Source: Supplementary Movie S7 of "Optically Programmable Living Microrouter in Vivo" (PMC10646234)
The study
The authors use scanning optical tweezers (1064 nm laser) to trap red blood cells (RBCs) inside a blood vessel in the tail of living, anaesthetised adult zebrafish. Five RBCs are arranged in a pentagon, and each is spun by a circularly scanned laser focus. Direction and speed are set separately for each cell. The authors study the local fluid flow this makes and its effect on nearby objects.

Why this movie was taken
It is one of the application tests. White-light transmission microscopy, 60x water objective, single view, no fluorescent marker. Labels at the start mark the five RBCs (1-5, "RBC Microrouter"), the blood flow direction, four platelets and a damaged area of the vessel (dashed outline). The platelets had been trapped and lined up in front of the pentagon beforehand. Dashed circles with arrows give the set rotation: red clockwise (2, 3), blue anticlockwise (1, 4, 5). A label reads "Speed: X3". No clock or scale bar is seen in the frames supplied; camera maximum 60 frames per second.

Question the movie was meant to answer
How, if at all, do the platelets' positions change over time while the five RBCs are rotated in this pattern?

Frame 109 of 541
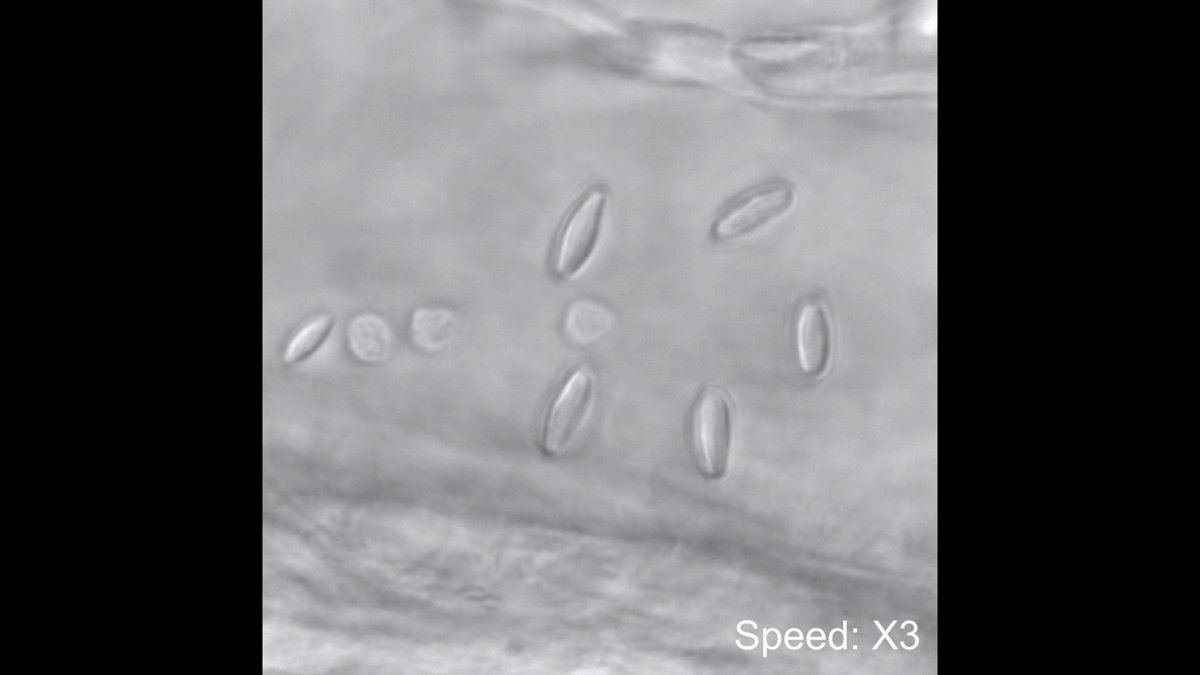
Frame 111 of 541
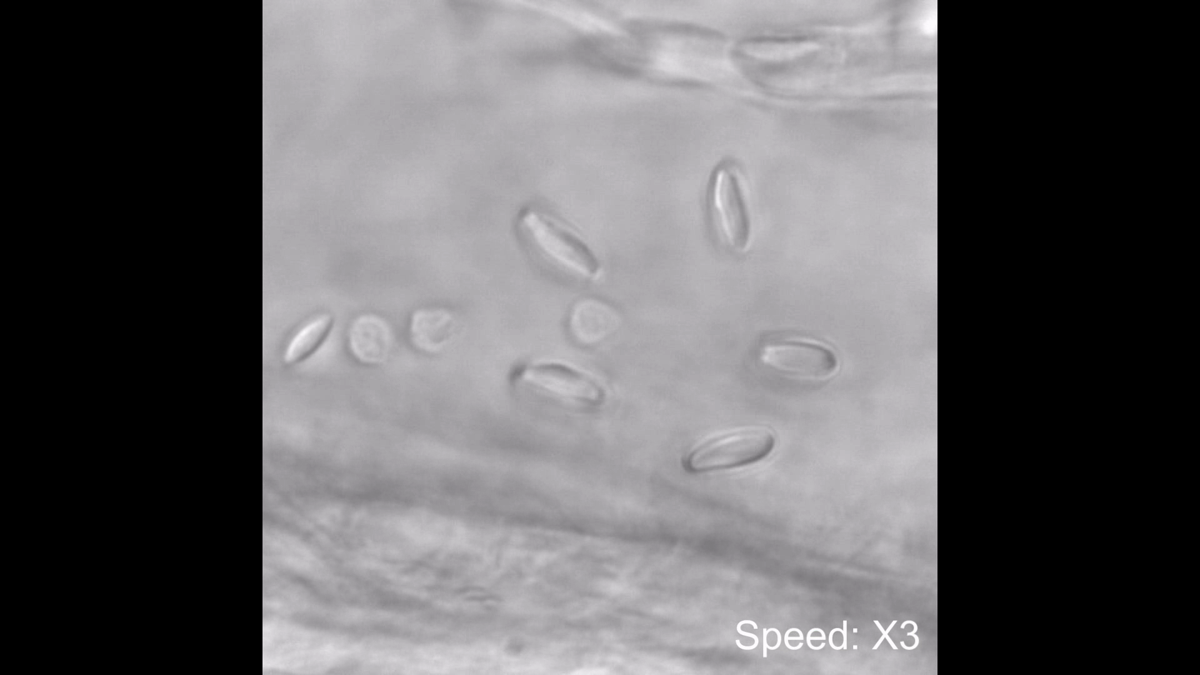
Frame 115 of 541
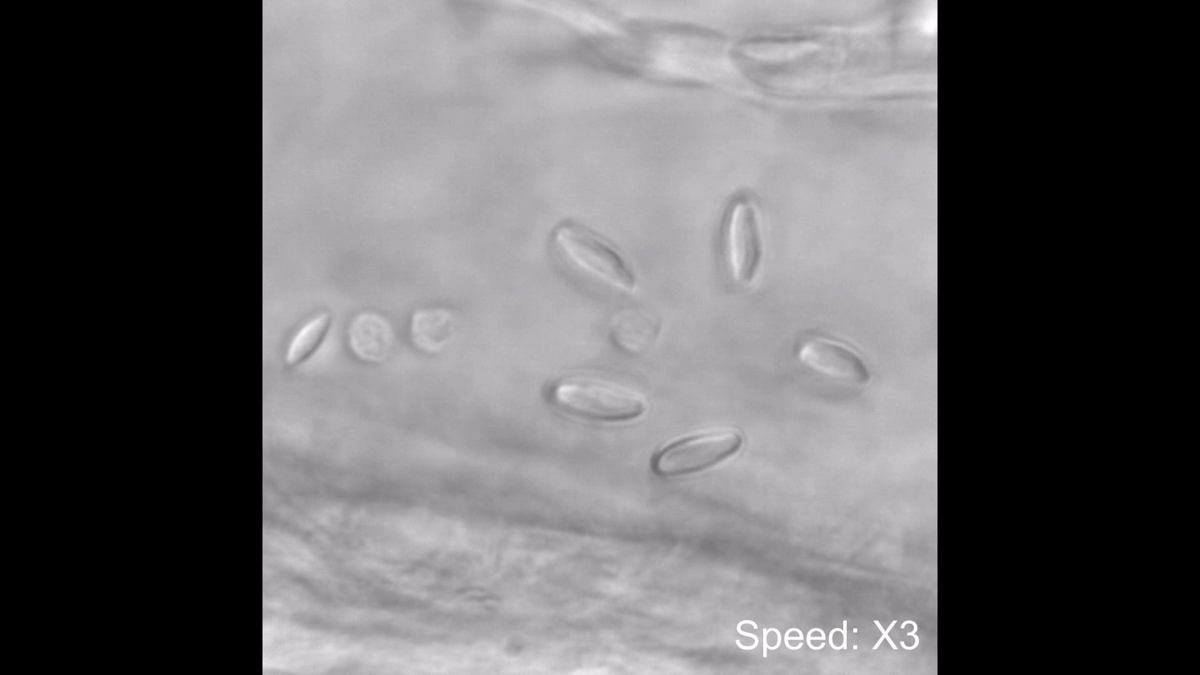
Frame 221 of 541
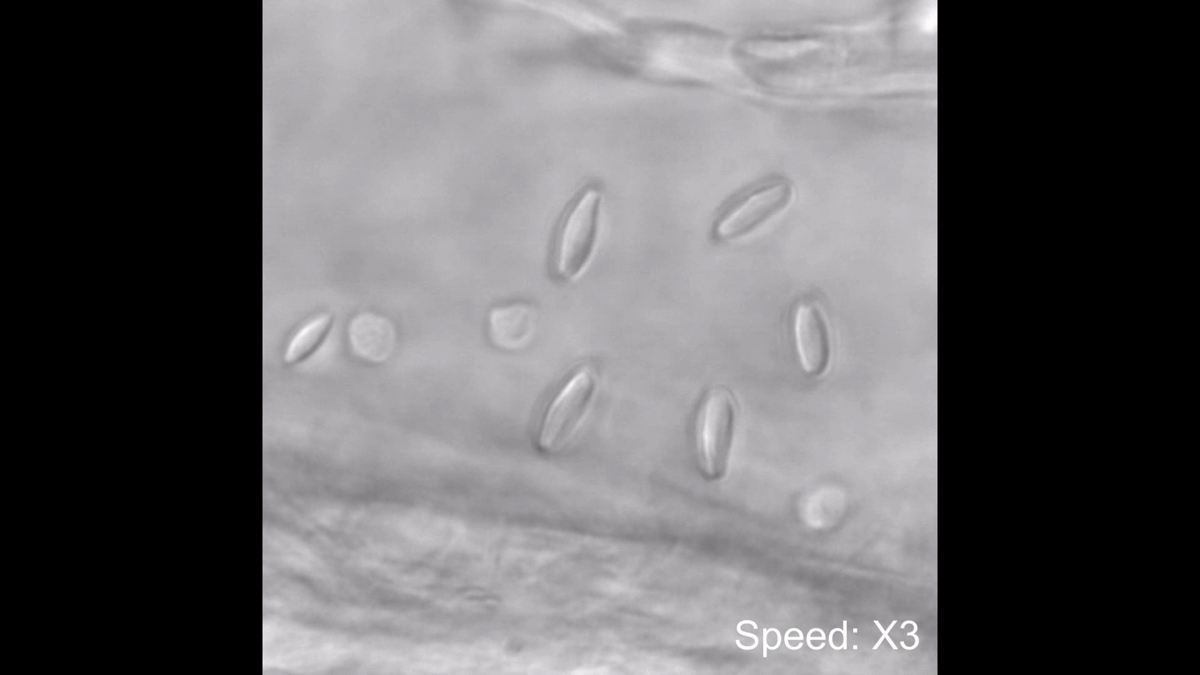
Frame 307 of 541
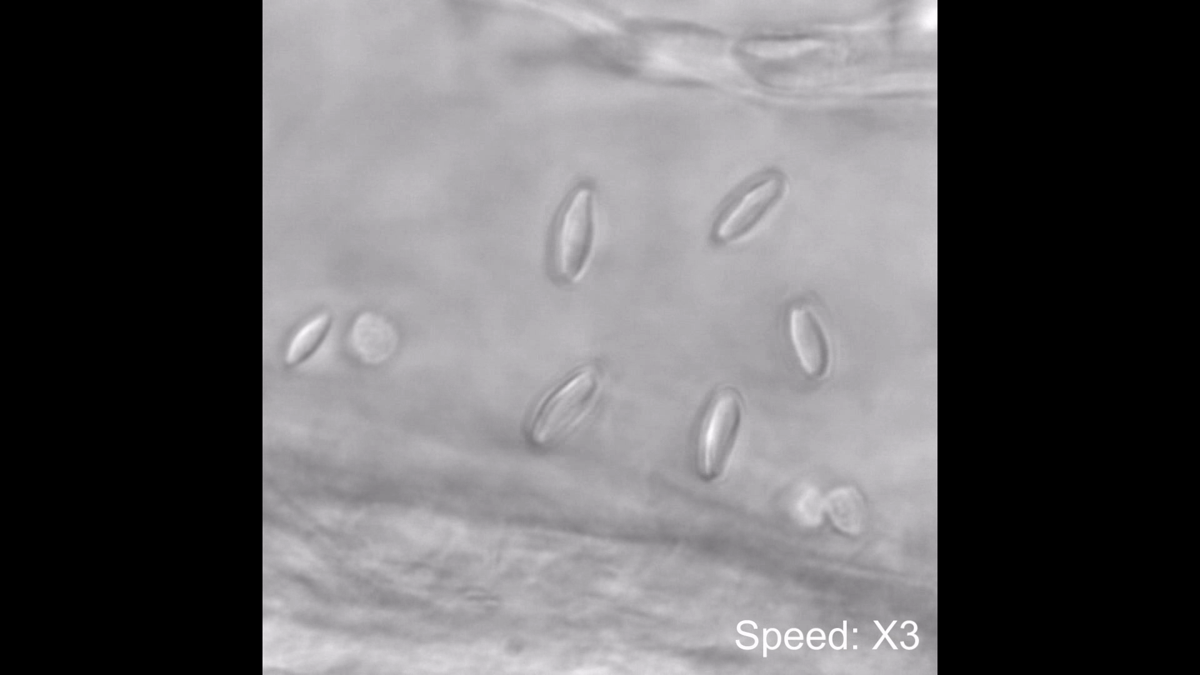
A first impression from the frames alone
Platelets cross the gaps in pulses tied to the sweep of off-centre red cell paddles. Seen: each red cell's centre travels round a small circle while its long axis points outward. By the notes, platelets in the gaps advance on the near strokes and stall, or slip back slightly, on the return strokes (frames 107–115 and the turn ending at 383). Established: at negligible inertia, net transport needs a stroke whose forward and return paths differ. Inference: the off-centre sweep may provide that difference, because the return stroke passes farther from the platelet, so the router would act partly as a ratchet and not only as a set of steady vortices. Near contact with the cell tips and ambient flow are alternatives.

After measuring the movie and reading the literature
Platelets surge once per red-cell turn
In one movie, three of three tracked platelets pushed through a ring of laser-spun red blood cells moved in surges matched to the cells' turning, most likely because each cell swings round off-centre; a ratchet was not shown and was not needed in a simple flow model.

Five red blood cells, held in a ring by lasers and spun, carry platelets toward a damaged patch of vessel wall. The first reader proposed that platelets advance in pulses as off-centre cells sweep by, and that the ring acts partly as a ratchet.

The key experiment for cause is missing: rotors stopped, centred or reversed. What follows is one movie, three tracked platelets and a simple model.

The pulses are there. All five cells circle off-centre with their long axes near the orbit radius, and keep step. The sped-up movie drops source frames unevenly, so neighbouring frames are one or two source frames apart. With rotor angle as clock, three of three platelets are modulated in the middle and exit of the ring (p = 0.019, 0.026, 0 of 5000), and two of three at entry (p = 0.016, 0.003; the other 0.071). Peaks fall at 228-249 degrees at entry and 152-191 degrees later, about where neighbouring cells lie close to the path and move along it. Slip-back is small: 5-7% of forward distance in the middle and exit, almost none at entry.

Some results are mixed. One zone's strongest frequency is near twice the rotor rate. Upstream and downstream zones disagree between platelets. The p values are uncorrected and samples small. A platelet still in its trap stayed within about 5 px, which limits tracker noise but was not phase-tested.

A viscous-flow model using the measured orbits, not fitted to platelets, predicts peaks at 249 and 179 degrees; centred cells would give no once-per-turn pulse. This supports the off-centre orbit as the likely cause. Contact with cell tips and laser pull remain possible contributors.

The ratchet is not supported. In the model, averaged flow carries a tracer through the entry as fast as pulsed flow does, and centred cells also transport it. But the model overstates pulse amplitude about threefold, and past the entry one pulsed run was slower and took a different path (9.96 against 6.81 turns). Its 1.6-fold gain in mean flow from eccentricity is untested, and observed speeds lie between the centred and off-centre predictions.

Repetition is untested. S6 shows off-centre orbits and uneven cargo steps by eye, but tracking failed.

The source paper shows the off-centre drive (Fig. 2a, Fig. S1 caption) and jagged paths (Figs 4, 5b), but I found no mention of pulses. The nearest other paper opened, PMC7375249, uses rotated red cells to control flow. What remains is a phase-resolved measurement of an expected near-field effect.

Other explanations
1. Uneven frame skipping. For: present. Against: modulation persists after correction, with different peak phases by zone. About 3% as main cause.
2. Contact or pushing by cell tips. For: contact or near-contact at frames 104, 113, 387. Against: the model gives the phases without contact. Not separated by any test; 25% important.
3. Pulsatile blood flow or stage motion. Against: within each platelet entry and middle/exit peak 37-97 deg apart, and a held platelet stays put (it is trapped, so this is weak for blood flow). About 4%. Ambient flow may supply part of the mean drift.
4. Pull of the scanning laser on a passing platelet, which has the same period. Untested; 15%.
5. True ratchet. For: eccentric orbits raise modelled mean flow. Against: that gain is already in the time-averaged flow, and pulsing did not speed model transit. Untested in experiment; 10%.

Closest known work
Nearest opened: PMC10646234 (source): same system, paths and off-centre drive shown; left as new is only the phase-resolved measurement of pulses.
PMC7375249 (opened, keyword passages only): same general approach, red cells trapped and rotated in zebrafish vessels to control flow; no rotor-phase analysis of cargo in the passages seen.
Abstract only, not opened: PMC6418258, trapped micro-rotors sculpt flow to move particles, engineered system in vitro; PMC3304323, artificial cilium with asymmetric stroke; PMC6316184, streaming around a circularly vibrated pillar, a different (inertial) regime.

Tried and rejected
First tracker lost platelets 2 and 4; re-seeding recovered 2, not 4. Raw per-frame displacements rejected. S6 tracking failed; visual check only. S3 too noisy and S2 empty. Upstream and past-ring zones gave mixed results. Needed but not done: stopped, centred or reversed rotors (not available in the movies opened); phase test on held platelets; other bead sizes, walls and platelet size in the model; phase tracking in S6 and the unopened S4, S5, S8, S9 (movie and tool limits).

